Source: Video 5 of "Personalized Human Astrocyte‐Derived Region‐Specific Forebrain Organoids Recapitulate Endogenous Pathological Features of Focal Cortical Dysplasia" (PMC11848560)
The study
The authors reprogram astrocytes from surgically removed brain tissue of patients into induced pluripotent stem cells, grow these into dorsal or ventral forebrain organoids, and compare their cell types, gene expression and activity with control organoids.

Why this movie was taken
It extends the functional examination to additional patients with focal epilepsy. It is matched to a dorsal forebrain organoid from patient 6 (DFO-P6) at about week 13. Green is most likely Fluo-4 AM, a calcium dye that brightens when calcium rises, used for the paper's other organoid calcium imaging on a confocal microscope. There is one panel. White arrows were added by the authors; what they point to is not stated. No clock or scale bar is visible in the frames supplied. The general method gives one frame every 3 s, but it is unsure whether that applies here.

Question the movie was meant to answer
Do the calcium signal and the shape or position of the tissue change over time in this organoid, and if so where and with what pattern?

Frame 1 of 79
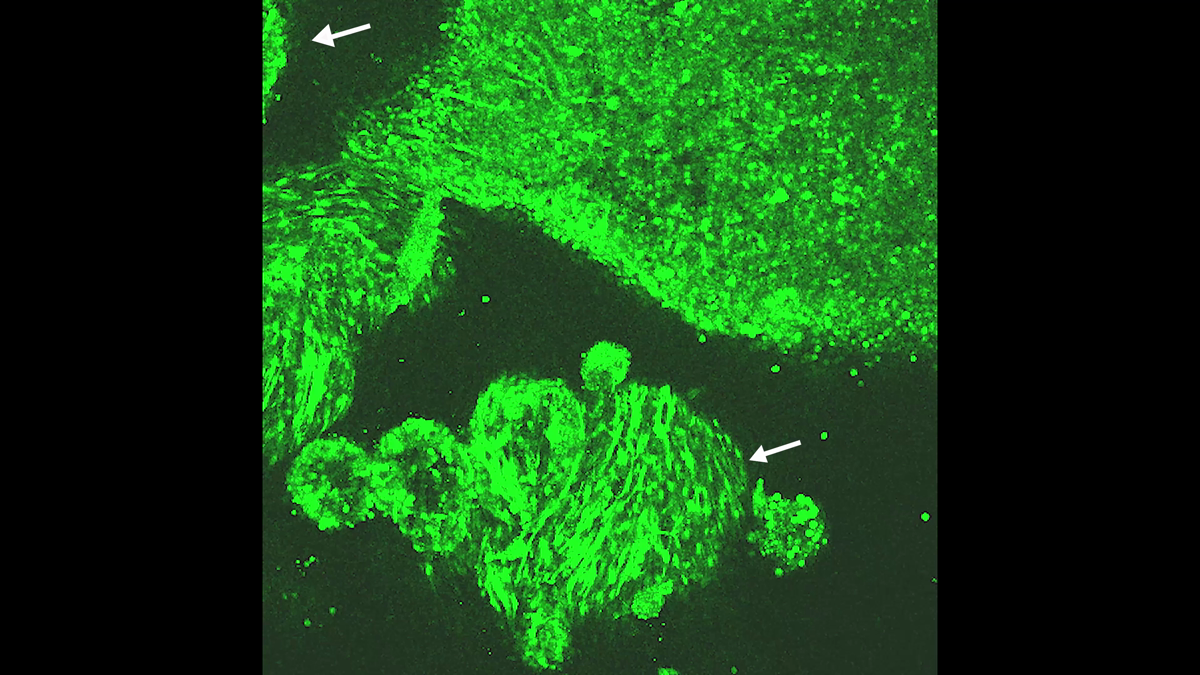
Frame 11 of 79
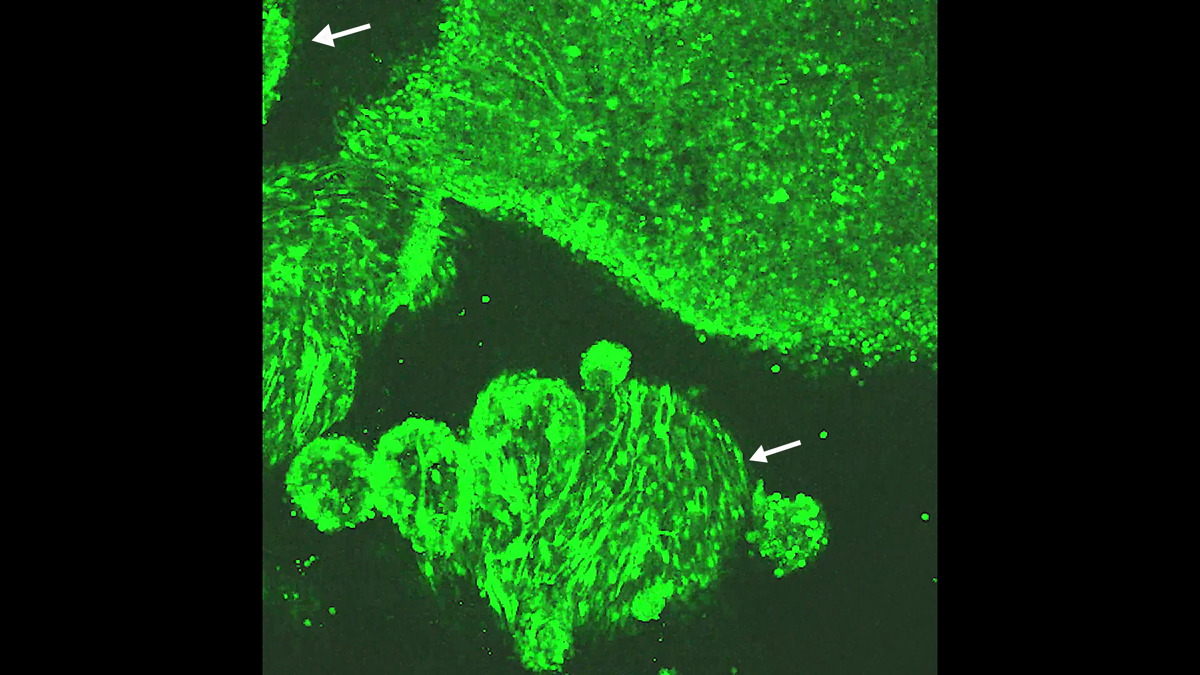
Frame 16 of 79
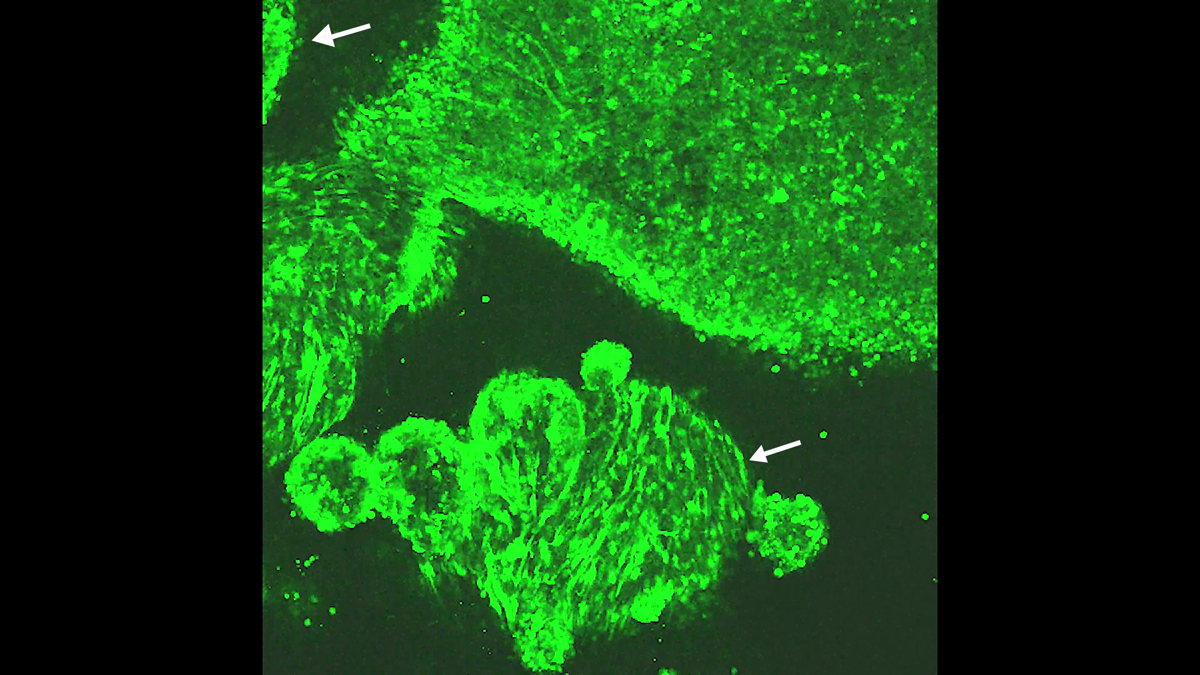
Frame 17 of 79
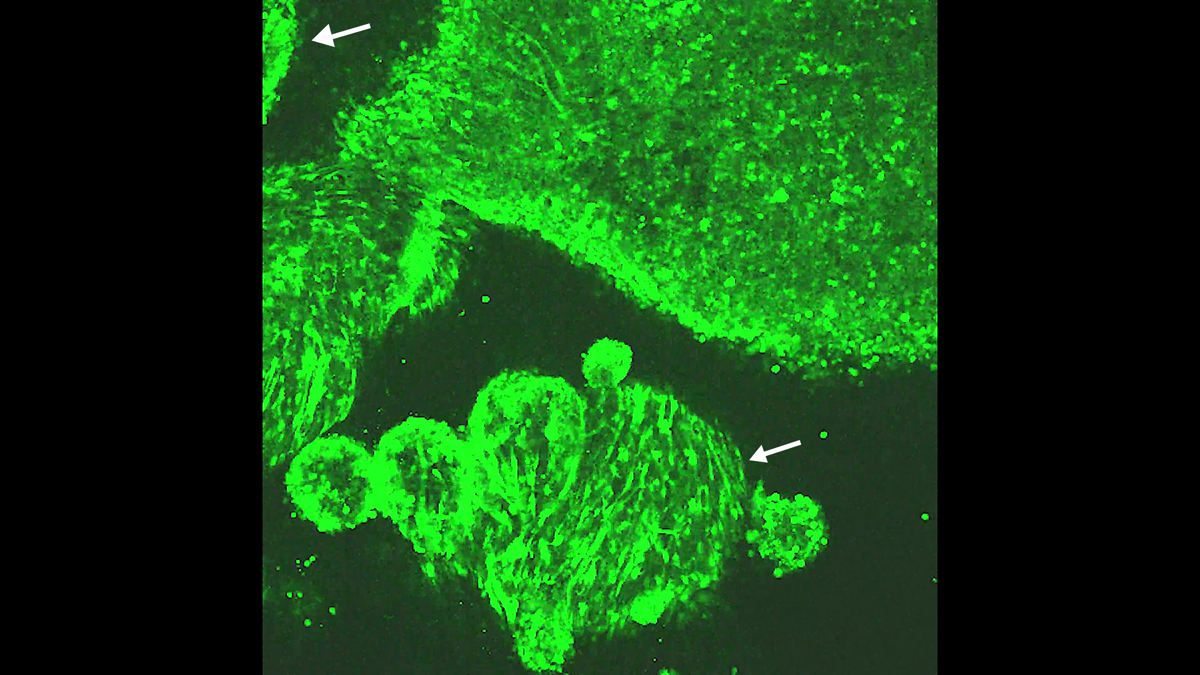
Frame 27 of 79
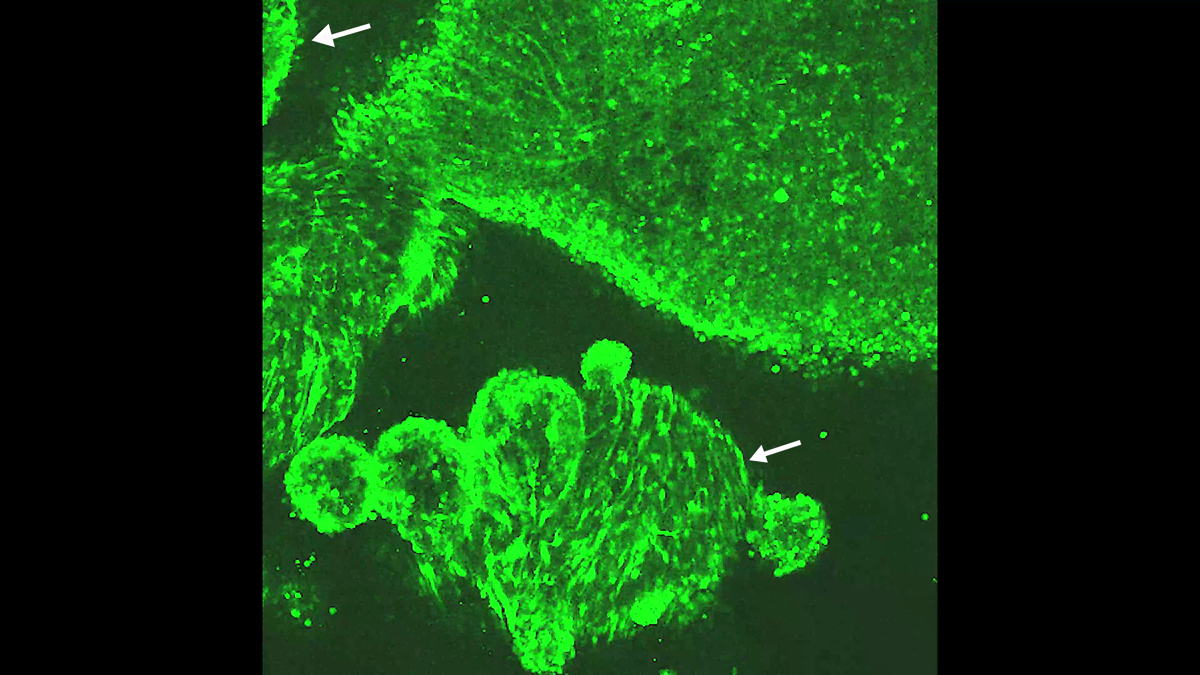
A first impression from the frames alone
A small bud flashes as one unit, with a nearly even early interval. The central strand is plainly visible at frames 5 and 11 and largely absent at frames 7, 9, 12, 14 and 16. The notes place whole-bud flashes at frames 5, 10-11 and 17, with the cells staying in place. Rim and core cells rising together suggests coupling through gap junctions or a shared synaptic or pacemaker input. Three events hint at regular spacing but do not prove it. A self-contained oscillator in a bud, separate from the quiet main body, would be unusual and relevant to focal hyperexcitability, though cell identity is unknown.

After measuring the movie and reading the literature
A small organoid bud flashes, then goes quiet
In one brain organoid grown from an epilepsy patient's cells, one small bud lights up three times in the same long, thin cells, each flash lasting about one frame, before going quiet; the brief flashes look more like young muscle than nerve cells, but no stain of this bud tests that.

What could not be tested comes first. No stain, blocker or faster recording of this bud exists in the material, so its cell type and the way its cells are linked are inferred. The movie carries no clock, and the paper's own plot for this organoid, Figure S10C, was not available.

What is seen is one bud, in one movie, flashing three times. At frames 5, 11 and 17, and at no other frame, at least half of its 11 active patches are on (7, 7 and 8 of 11). Patches chosen on frame 5 alone recur in 9 of 9 cases at both 11 and 17. The flashes far exceed random patches of tissue (0 of 1,159 above 6.6 grey levels; the bud rose about 15-22), and landmarks stay within a pixel. That makes a strand slipping through focus unlikely.

The first reader's wider wording needs trimming. The bud is not strictly one unit: only 5 of 11 patches pass the strict threshold in all three flashes, and frame 10 catches the lower and right part lit while the upper left is dark. That front may be a wave or a scanning effect. The interval is not shown to be regular: three events are as even as this 17% of the time by chance. Adding a weak event at frame 24 gives p of 0.04 or 0.02, but that event reached only 2 of 11 patches and was added after looking. The main body is not quiet either: the arrowed lobe jumps at frames 17 and 60, one of two coinciding with a flash, which chance would give about 10% of the time.

Muscle-like cells are the best explanation, at about 55%. Long cells light for about one frame, as brief as only 7 of 691 site-peaks in the patient organoid and 0 of 56 in the control of Video 1. This assumes equal frame intervals, and the site-peaks are not independent. The authors report rhythmic calcium activity and contractions in this organoid. Against it, an inward edge movement that first looked like a twitch is inconsistent: each edge moves in at only two of three flashes, other frames rank as high, and neighbouring motion contaminates frame 17. The interval would be slow for heart cells. A nerve-cell cluster remains possible at about 25%.

Nothing here supports focal hyperexcitability, and gap junctions are untested. The nearest known work is the source paper itself; beating patches of two other patients appear in its Figure 5 and Video 4. What may remain new is small: this bud's brief flashes, its falling quiet, and the part-way frame.

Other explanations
1) Neuronal cluster, about 25%. For: patient DFOs show synchronous propagating clusters. Against: brief like this in only 7 of 691 site-peaks; long cells. Both depend on equal frame timing and on shape alone.
2) Smooth- or skeletal-muscle-like cells, about 15% (part of the 55%). For: chick gut organoids contract every 13-20 s. Against: no marker evidence.
3) Glial or progenitor waves, about 12%. For: frame 10 front. Against: one-frame duration (established knowledge that these are usually slower; not tested here).
4) Strand moving into and out of plane, about 5%. Against: 9 of 9 patches recur, landmarks fixed within 1 px, bud pixels outside the event do not exceed threshold at these frames. Weakest for frame 17, when tissue jumps.
5) Display or compression artefact, under 2%. Large frame changes at 20-21 and 39-40 are not flash frames; neighbours do not flash.
6) Aliasing of a faster rhythm: not testable without the clock; it would alter the interval, not the flashes.

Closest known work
Nearest: PMC11848560 (source, passages and Figures 4-6 opened): same organoid, rhythmic calcium and contractions claimed. Left as new, if Figure S10C does not show it: which bud, its three brief flashes, quiet afterwards, and the part-way frame.
PMC5059139 (passages opened): mouse cardiac crescent; slow single-cell oscillations before beating, then propagating transients with about 30 beats/min. Same: young contractile tissue with calcium before clear contraction. Differs: slow phase asynchronous, here group-wide.
PMC12373395 (passages opened): chick gut contractile organoid, 13-20 s intervals, coordinated calcium; gap junction blockers had no detectable effect on the recurring contractions. Same: compact oscillator, similar interval if 3 s/frame. Differs: species and tissue.
PMC6739638 (passages opened): human cerebral organoids with mostly asynchronous cells at days 76-104, synchronized bursts after dissociation; neuronal. Shows group firing is also possible in neural networks.
PMC13008676 (passage opened): review that restates the source's cardiomyocyte-like cells.
PMC11774837 (opened by word search only): no match.

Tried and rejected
Regular clock: not supported with three events (p=0.17); with four, p=0.04 or 0.02, post hoc. Bud twitch as firm evidence of contraction: withdrawn after sector ranking. Bud-lobe coupling: 1 of 2, p=0.10. Global brightness steps at frames 9 and 14: most regions, not the flashes. Drift: bud shifts 0-0.15 px in one dimension per frame. Optical flow: too noisy, replaced by block matching. Tissue-tip registration false at 60 and 78-79, not used. Purely horizontal scan cut in frame 10: fits less well, not excluded. Video 4 beat counts are in kept frames with unverified time base (P5 13-18, later 28-29; P2 21-43), so no rate comparison.

